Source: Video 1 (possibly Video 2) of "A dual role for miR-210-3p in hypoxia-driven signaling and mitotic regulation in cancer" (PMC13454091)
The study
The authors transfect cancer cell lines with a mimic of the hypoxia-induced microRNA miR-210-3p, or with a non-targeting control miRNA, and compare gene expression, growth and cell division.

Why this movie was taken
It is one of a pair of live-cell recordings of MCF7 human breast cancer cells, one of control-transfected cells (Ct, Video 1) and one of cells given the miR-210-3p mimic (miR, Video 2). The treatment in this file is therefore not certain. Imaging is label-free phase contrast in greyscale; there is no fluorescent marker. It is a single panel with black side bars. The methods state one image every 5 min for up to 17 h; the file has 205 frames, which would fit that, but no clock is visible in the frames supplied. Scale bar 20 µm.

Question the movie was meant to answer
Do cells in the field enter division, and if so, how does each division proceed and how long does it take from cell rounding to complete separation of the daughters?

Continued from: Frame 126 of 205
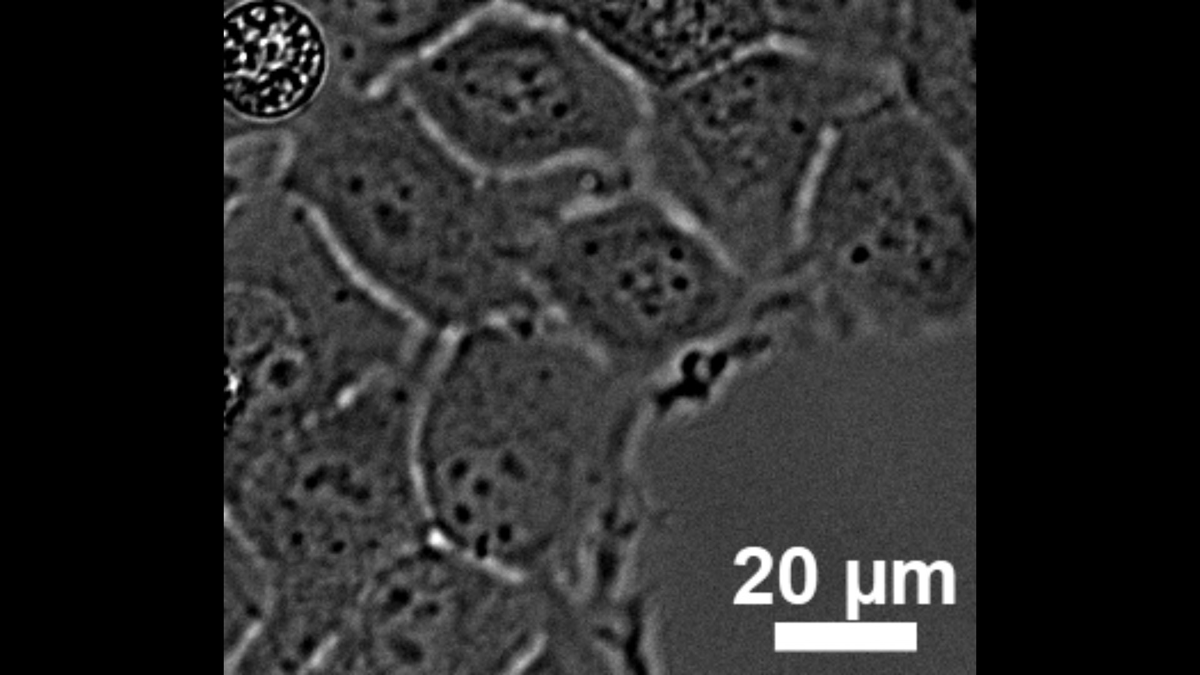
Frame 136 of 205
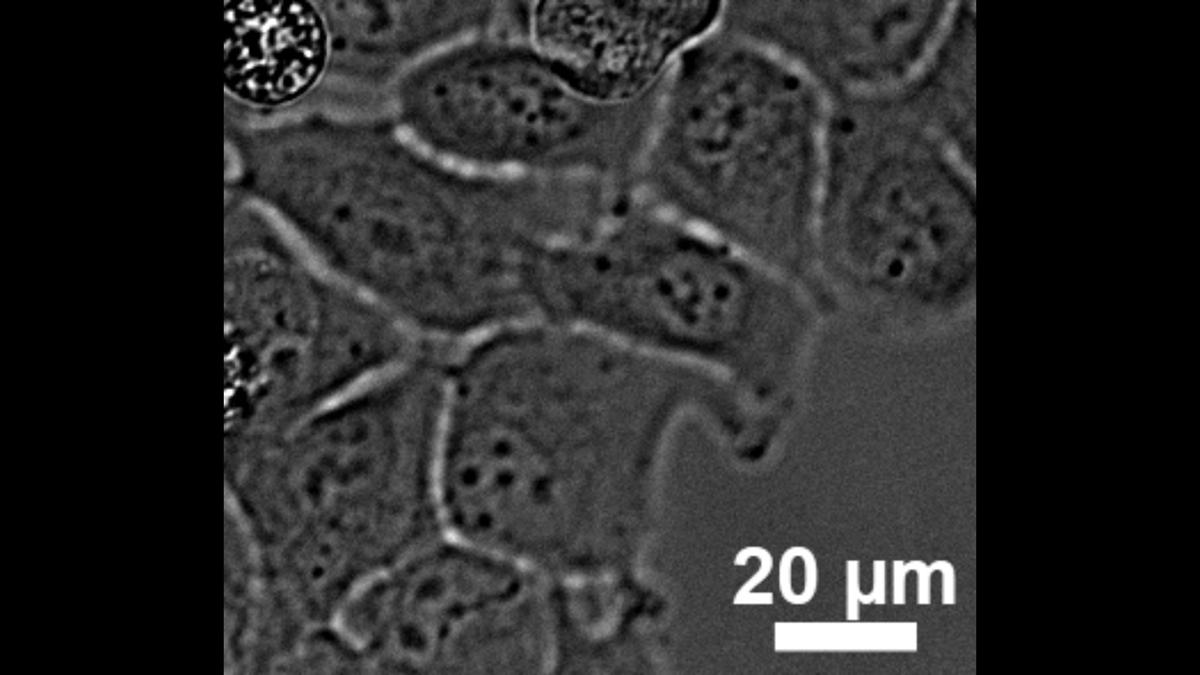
The interior cell that had darkened is very probably going through mitosis. It contracts into a smooth, bright-rimmed sphere within about 10–25 minutes (nominal timing), its width in the field falling from roughly 28 to 22 µm, probably as cortical tension rises and adhesions loosen. In the last frame, about 50 minutes after it darkened, it widens and becomes lobed, with a notch on one side. Anaphase elongation with early furrowing or polar blebbing would do this, but part of the cell lies outside the field, no chromosomes are resolved, and apoptotic blebbing remains possible.

The older outer daughter becomes strongly protrusive: ruffles erupt at its pointed tip, then a lamella advances about 10–15 µm into the bay within some 25 minutes, presumably by actin polymerisation. Meanwhile the first postmitotic cell's free edge smooths. At the older sisters' neck, flaps repeatedly reshape the junction, and a dark body remains nearby, so abscission is still unproven. The second pair keeps its shared border two hours after furrowing.

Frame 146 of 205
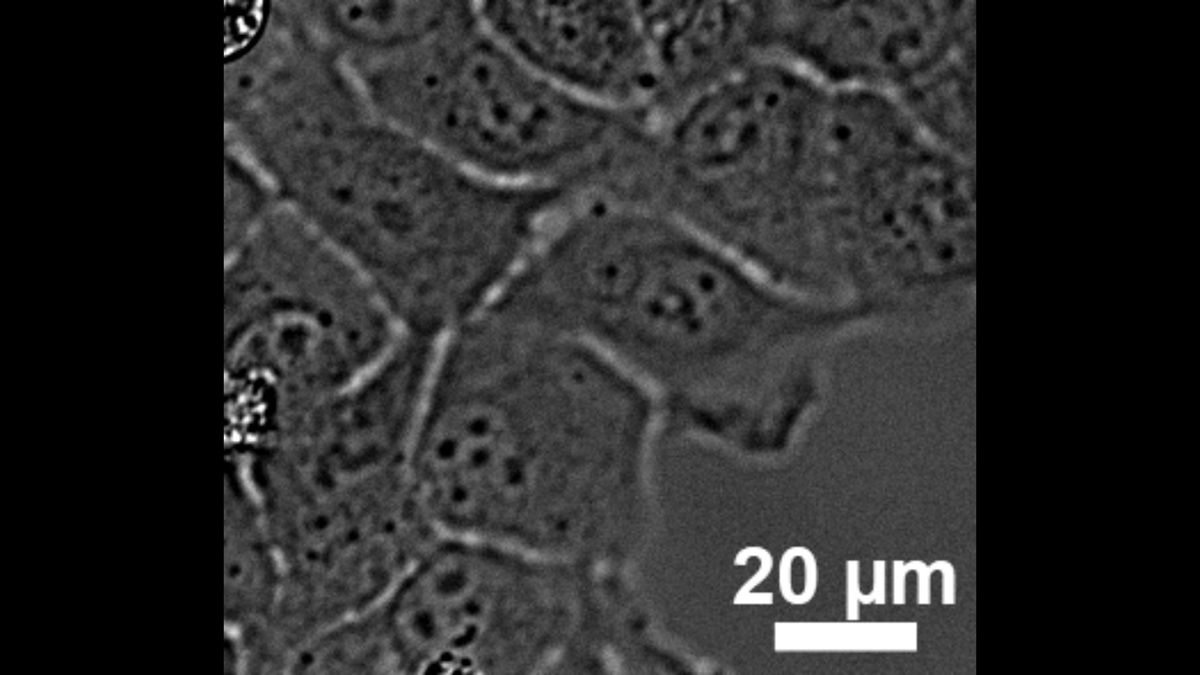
The interior cell divides. Five minutes after the lobed stage (nominal timing) two dark-edged round bodies lie side by side where the single mother had been, so cleavage falls about 40–50 minutes after she rounded, in line with the earlier divisions. The daughter that stays in view is a smooth sphere about 17 µm wide where the mother was 22 µm, roughly what halving her volume predicts. It flattens within another 15 minutes, and by the end a nucleus with dark nucleolus-like spots has appeared. The sister, at first mostly outside the field, flattens beside it into a granular cell across a bright border. A small dark body sits on that border for at least half an hour, perhaps the midbody, so abscission is unproven and complete separation untimed. Orderly respreading on both sides argues against apoptotic blebbing.

The older outer daughter's lamella collapses within about 15 minutes and a new ruffled one appears late, but its nucleus barely moves, so this is cyclic protrusion and retraction rather than migration.

The second pair's border fades late. Flat membrane overlap probably explains this, since other junctions also come and go, though furrow regression into a binucleate cell cannot be excluded.

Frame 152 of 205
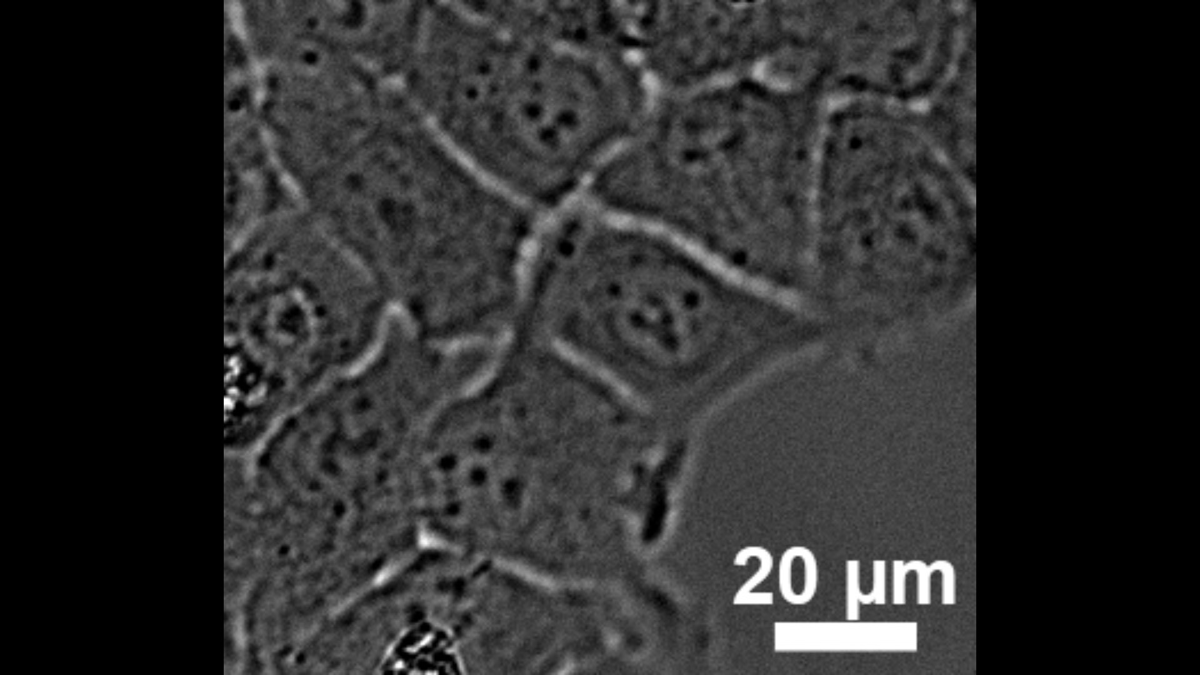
The second pair of daughters, now over three hours after furrowing (nominal timing), regains a visible shared border: it returns within about 10 minutes and ends as a continuous line between two nuclei. This makes furrow regression, which the last note left open, unlikely; the sisters probably just overlapped flatly for a while. Abscission still cannot be seen.

The older sisters' surroundings also rearrange. The wedge of cytoplasm between them narrows until they and two neighbours almost meet at one vertex, so their earlier loss of contact is being reversed, probably by junctional tension and lamellar retraction. The outer sister's new lamella curls into a fold and collapses within 10 minutes, leaving a smooth concave edge that could be contractile.

The first postmitotic cell becomes active last. It ruffles at the bay, while its interior border, intact for about 20 minutes, fades in the middle and splits into flaps, suggesting overlap or junction turnover. It keeps about five nucleoli. The first interior sphere leaves the field unchanged, having stayed round for more than nine hours without a plate or furrow, as a dead cell would; a second coarse body remains over an interior cell. No new division begins.

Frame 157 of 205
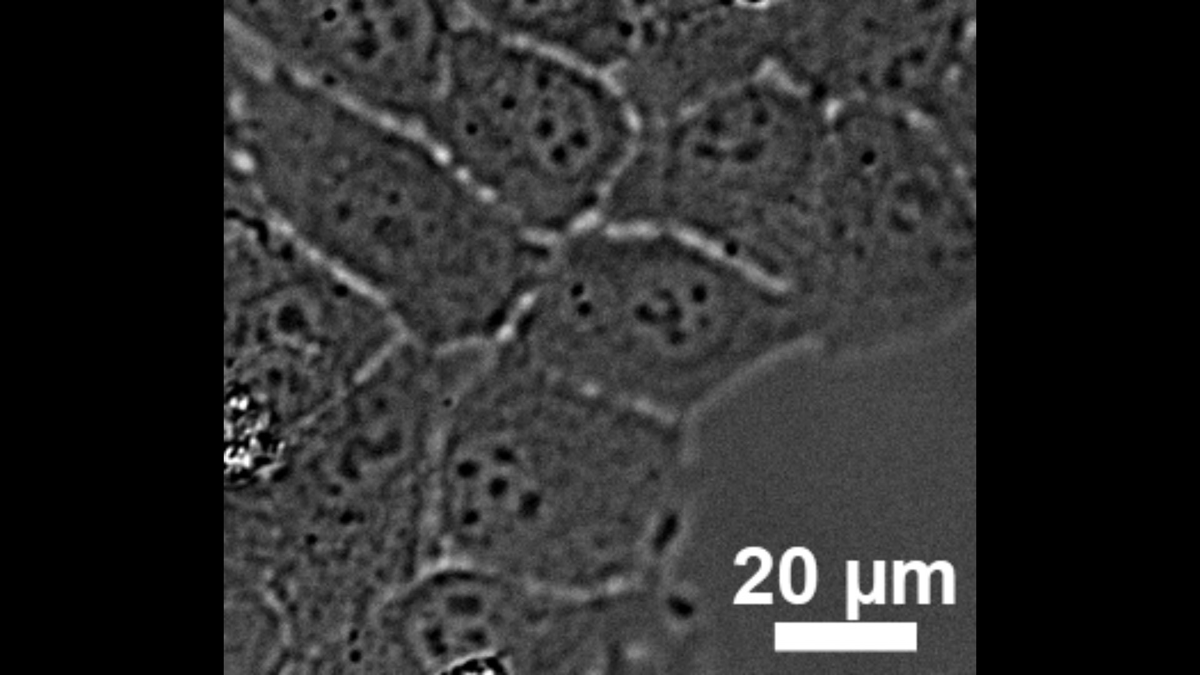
The epithelium is remodelling its junctions, and no cell rounds up or divides over these 25 minutes (nominal timing). The first postmitotic cell rebuilds the interior border that had split: within about 10 minutes a continuous curved line passes its nucleus, then straightens before dimming. At the same time its inner neighbour's border with the cell lying under the second coarse sphere shrinks to a short segment. Contacts are therefore being gained and lost side by side, probably through lamellar overlap and cadherin turnover.

At the bay, the first postmitotic cell's ruffle peaks as a folded protrusion after 10–15 minutes, then collapses to small folds without lasting advance, another protrusion–retraction cycle. The outer sister's concave edge stays smooth. Behind it, a kinked, hooked boundary becomes nearly straight, suggesting rising junctional tension. Many borders look beaded late, though sharper focus may contribute.

The second pair's border fades again while their two nuclei remain apart, so its recovery was temporary; flat overlap still fits best. Abscission remains unseen.

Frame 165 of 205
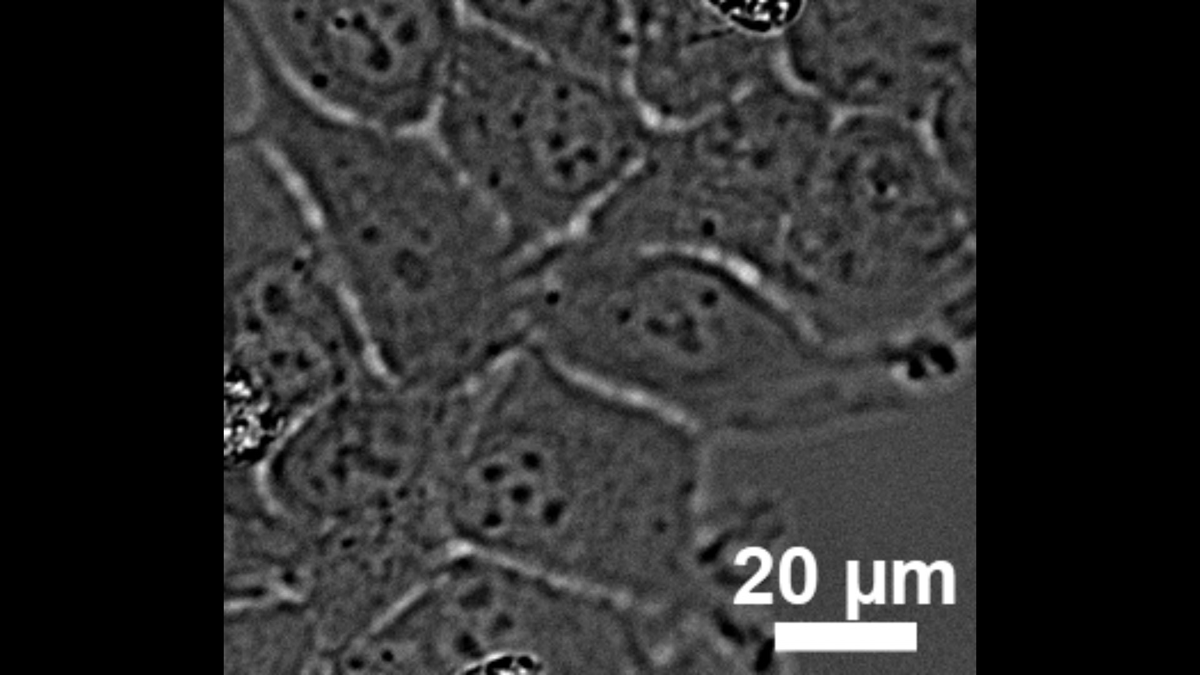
The outer sister cell ends its quiet phase by pushing out a new lamella, while no cell visibly rounds or divides over these 40 minutes (nominal timing). Its concave free edge stays smooth for about 15 minutes, then throws up a thick fold within 5. Ruffles spread along the neighbouring margin as thin lamella advances about 12 µm into the bay over the next 20 minutes. Rac- and Arp2/3-driven actin assembly could produce this rapid switch. Because its nucleus moves little, this still fits cyclic protrusion rather than sustained migration.

Interior contacts also shift. The older sisters keep a short shared border, which late on breaks into oblique, parallel streaks, probably overlapping flaps. The short border beside the second coarse sphere fades, and a bright, curved one appears along the inner neighbour. The second pair's border partly returns, again arguing against furrow regression.

A coarsely granular body becomes more exposed at the field edge. It resembles the earlier spheres, so debris or a dying cell seems likelier than mitosis.

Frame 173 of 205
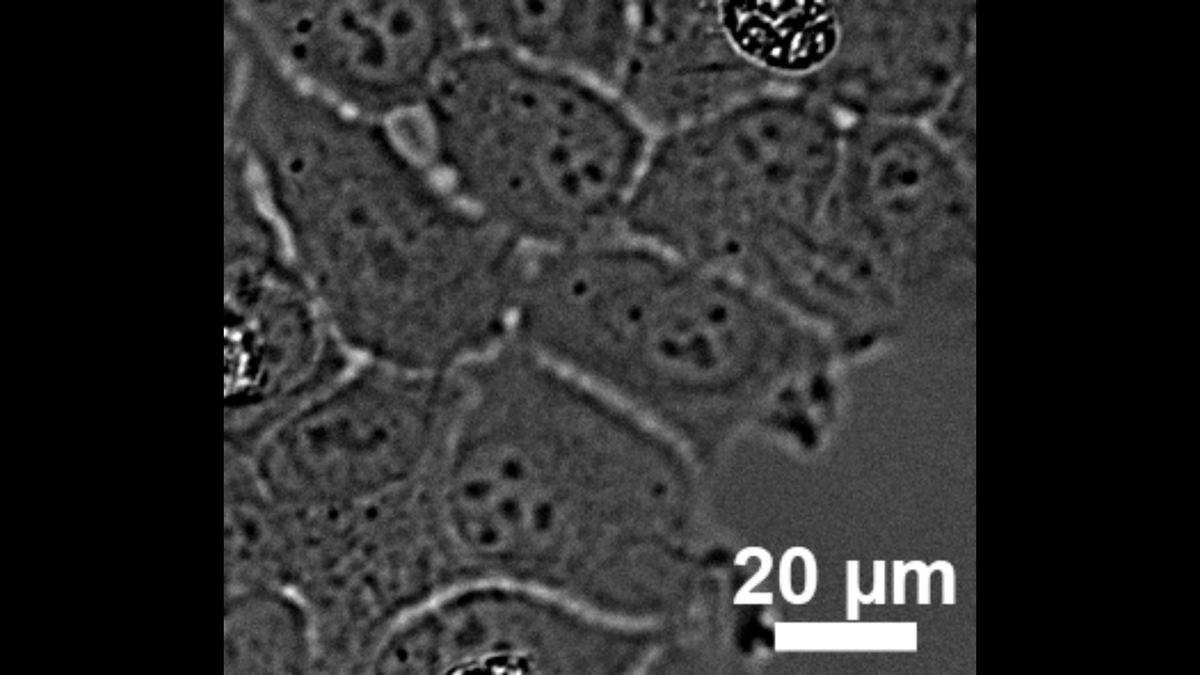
The epithelium reseals one contact and then partly opens it; no cell divides over these 40 minutes (nominal timing). The streaked overlap beside the older sisters sharpens within about 15 minutes into crisp borders between them and the neighbour behind them, probably as flaps retract and cadherin junctions re-form. The neighbour's border with the inner sister then thickens and, over the last 15 minutes, swells into a bright-rimmed pocket about 8 µm long, with beads along the junction. Local junction separation with trapped fluid could produce this, perhaps under contractile tension; a bleb or membrane fold is also possible.

The outer sister's lamella collapses within 15–20 minutes to a smooth concave edge, then a new ruffle erupts, another turn of its protrusion cycle. The second pair's border stands clearly between two outlined nuclei, further against furrow regression.

The granular body now shows as a coarse sphere of about 16 µm without a chromosome plate, still favouring a dying or detached cell. Beside the first postmitotic cell, a neighbour's border bows into a smooth arch, possibly early contraction.

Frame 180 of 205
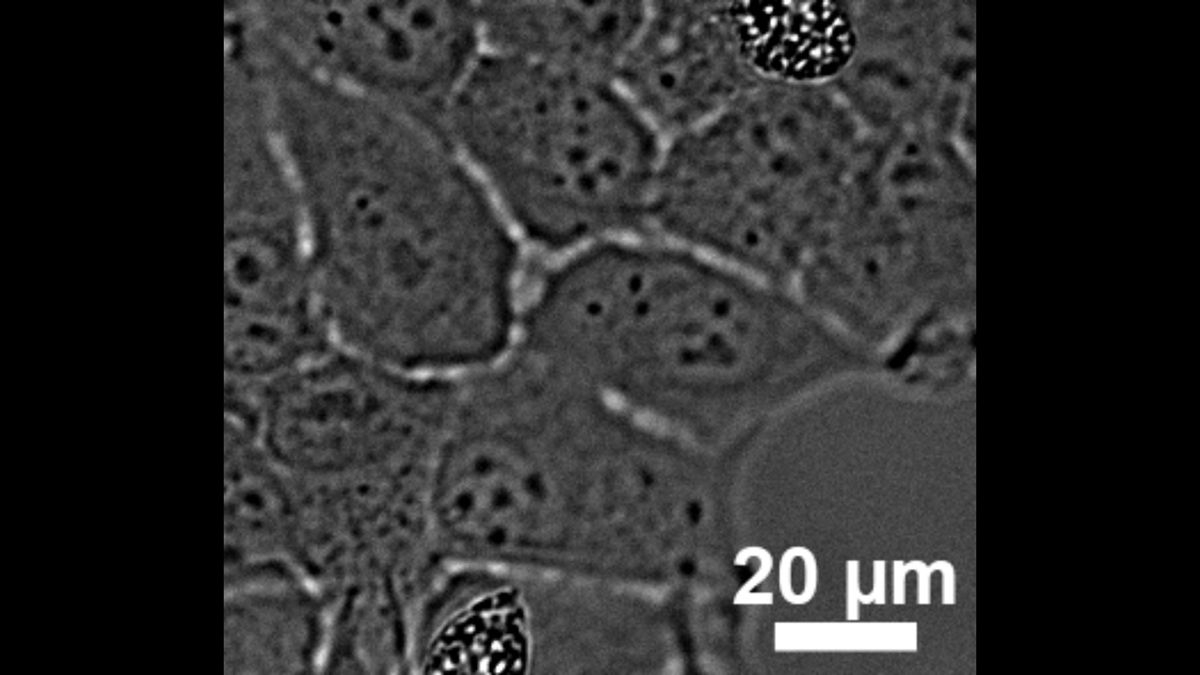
The second coarse sphere breaks loose, which makes it very probably a detached, dead cell lying over the epithelium rather than a stalled mitosis. After nearly five hours almost fixed over one interior cell, it moves about 35 µm within 5 minutes (nominal timing), carrying a clear, bleb-like shell, and is gone 5 minutes later. The cells beneath keep outlined nuclei with nucleoli, so they remain intact in interphase.

The living epithelium remodels its contacts without dividing. The junctional pocket beside the inner sister collapses within about 10 minutes, leaving a continuous border. The neighbour behind also rebuilds a border with the outer sister, which then thickens, beads and swells at the vertex. This neighbour's lower end becomes smooth and convex, perhaps through cortical contraction, but it stays spread with a faint nucleolus, so rounding is not established.

The arched border beside the first postmitotic cell straightens, weakening the suggestion of early contraction there. The outer sister's ruffle collapses within 5 minutes; new ruffles erupt late at its outer corner as lamella advances along the adjoining margin.

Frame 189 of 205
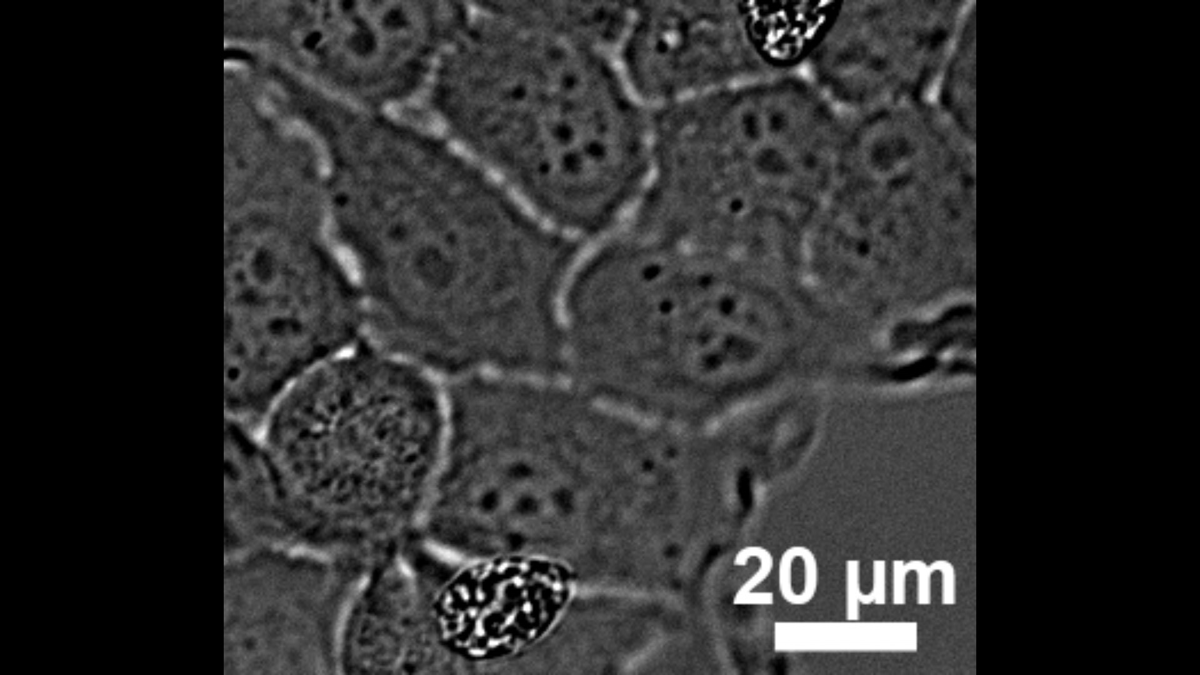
The interior-side neighbour of the first postmitotic cell is very probably entering mitosis. Its irregular dark nucleoli fade over about 30 minutes (nominal timing), leaving a finely granular interior without a clear nuclear outline, as expected when nucleoli disassemble in prophase and the envelope then breaks down. Within the next 10 minutes it draws in to a bright-rimmed, nearly round cell about 25 µm across, probably as Cdk1 activity loosens adhesions and raises cortical tension. Surrounding cells stay in contact with it. No chromosome plate or furrow is visible, so rounding can be timed here but division cannot.

Just below it, a smooth round body about 18 µm wide, lifted out of focus, rises at the field edge and flattens within 5–10 minutes into a granular cell. It is the size of the earlier newborn daughters and respreads as they did, so a cell outside the field has possibly just divided.

The neighbour behind the older sisters stays spread with a visible nucleolus. Its convex lower end flattens and the swollen vertex beside it resolves into thin borders, so the suspected rounding there was junctional remodelling. The first postmitotic cell ruffles into the bay after its smooth edge breaks up. Some granular bodies appear briefly over the epithelium and are gone within minutes, leaving the cells beneath intact, which fits drifting dead cells or fragments.

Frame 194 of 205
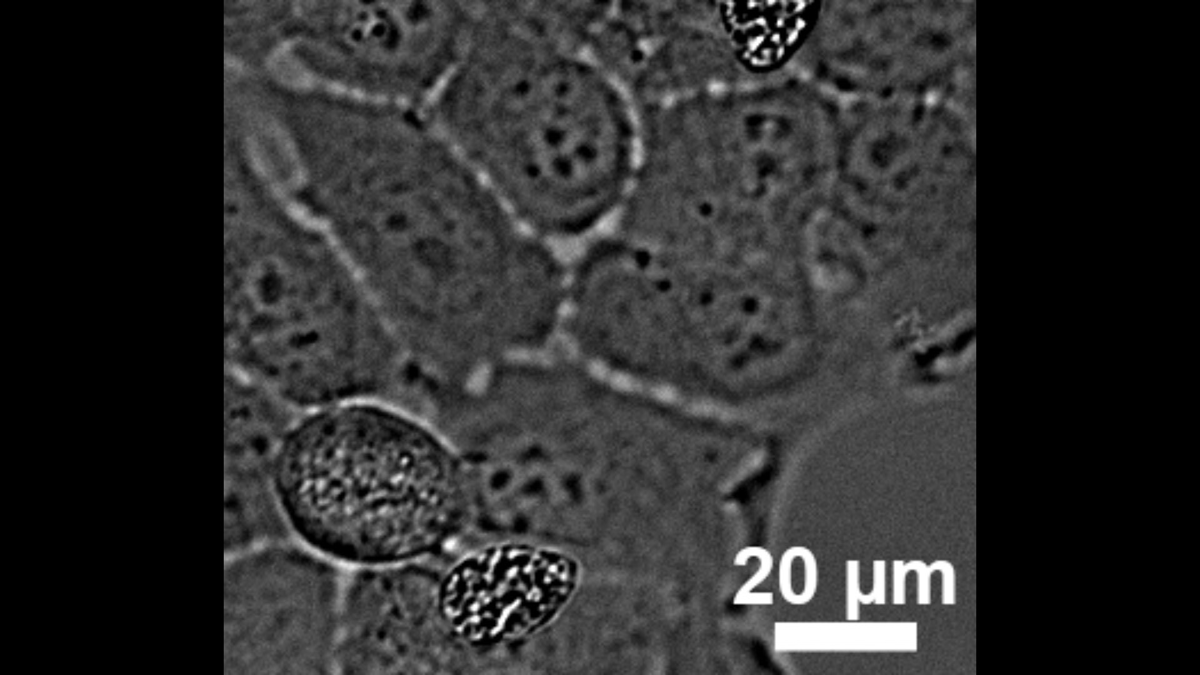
The rounded cell beside the first postmitotic cell completes its mitotic rounding but does not divide. It falls from about 28 to 22 µm across its long axis while staying about 25 µm in the other direction, and its angular outline becomes a smooth, dark-edged oval, probably as the actomyosin cortex tightens and remaining attachments yield. Its interior, with no nucleus or nucleoli, stays granular. After 15–20 minutes (nominal timing) the texture briefly lines up as a band across the middle, perhaps chromosomes congressing on a spindle, but the band blurs by the end, so metaphase is unproven. At 25 minutes or more after rounding, without a furrow, it is within the range of the earlier divisions.

The inner older sister draws into a smooth, convex oval, opening a bright gap at its vertex with two neighbours. Its many nucleoli remain distinct, so local contraction and junction remodelling fit better than mitosis. Two granular bodies that have lain over the epithelium for hours stay almost still, so not all such debris drifts away.

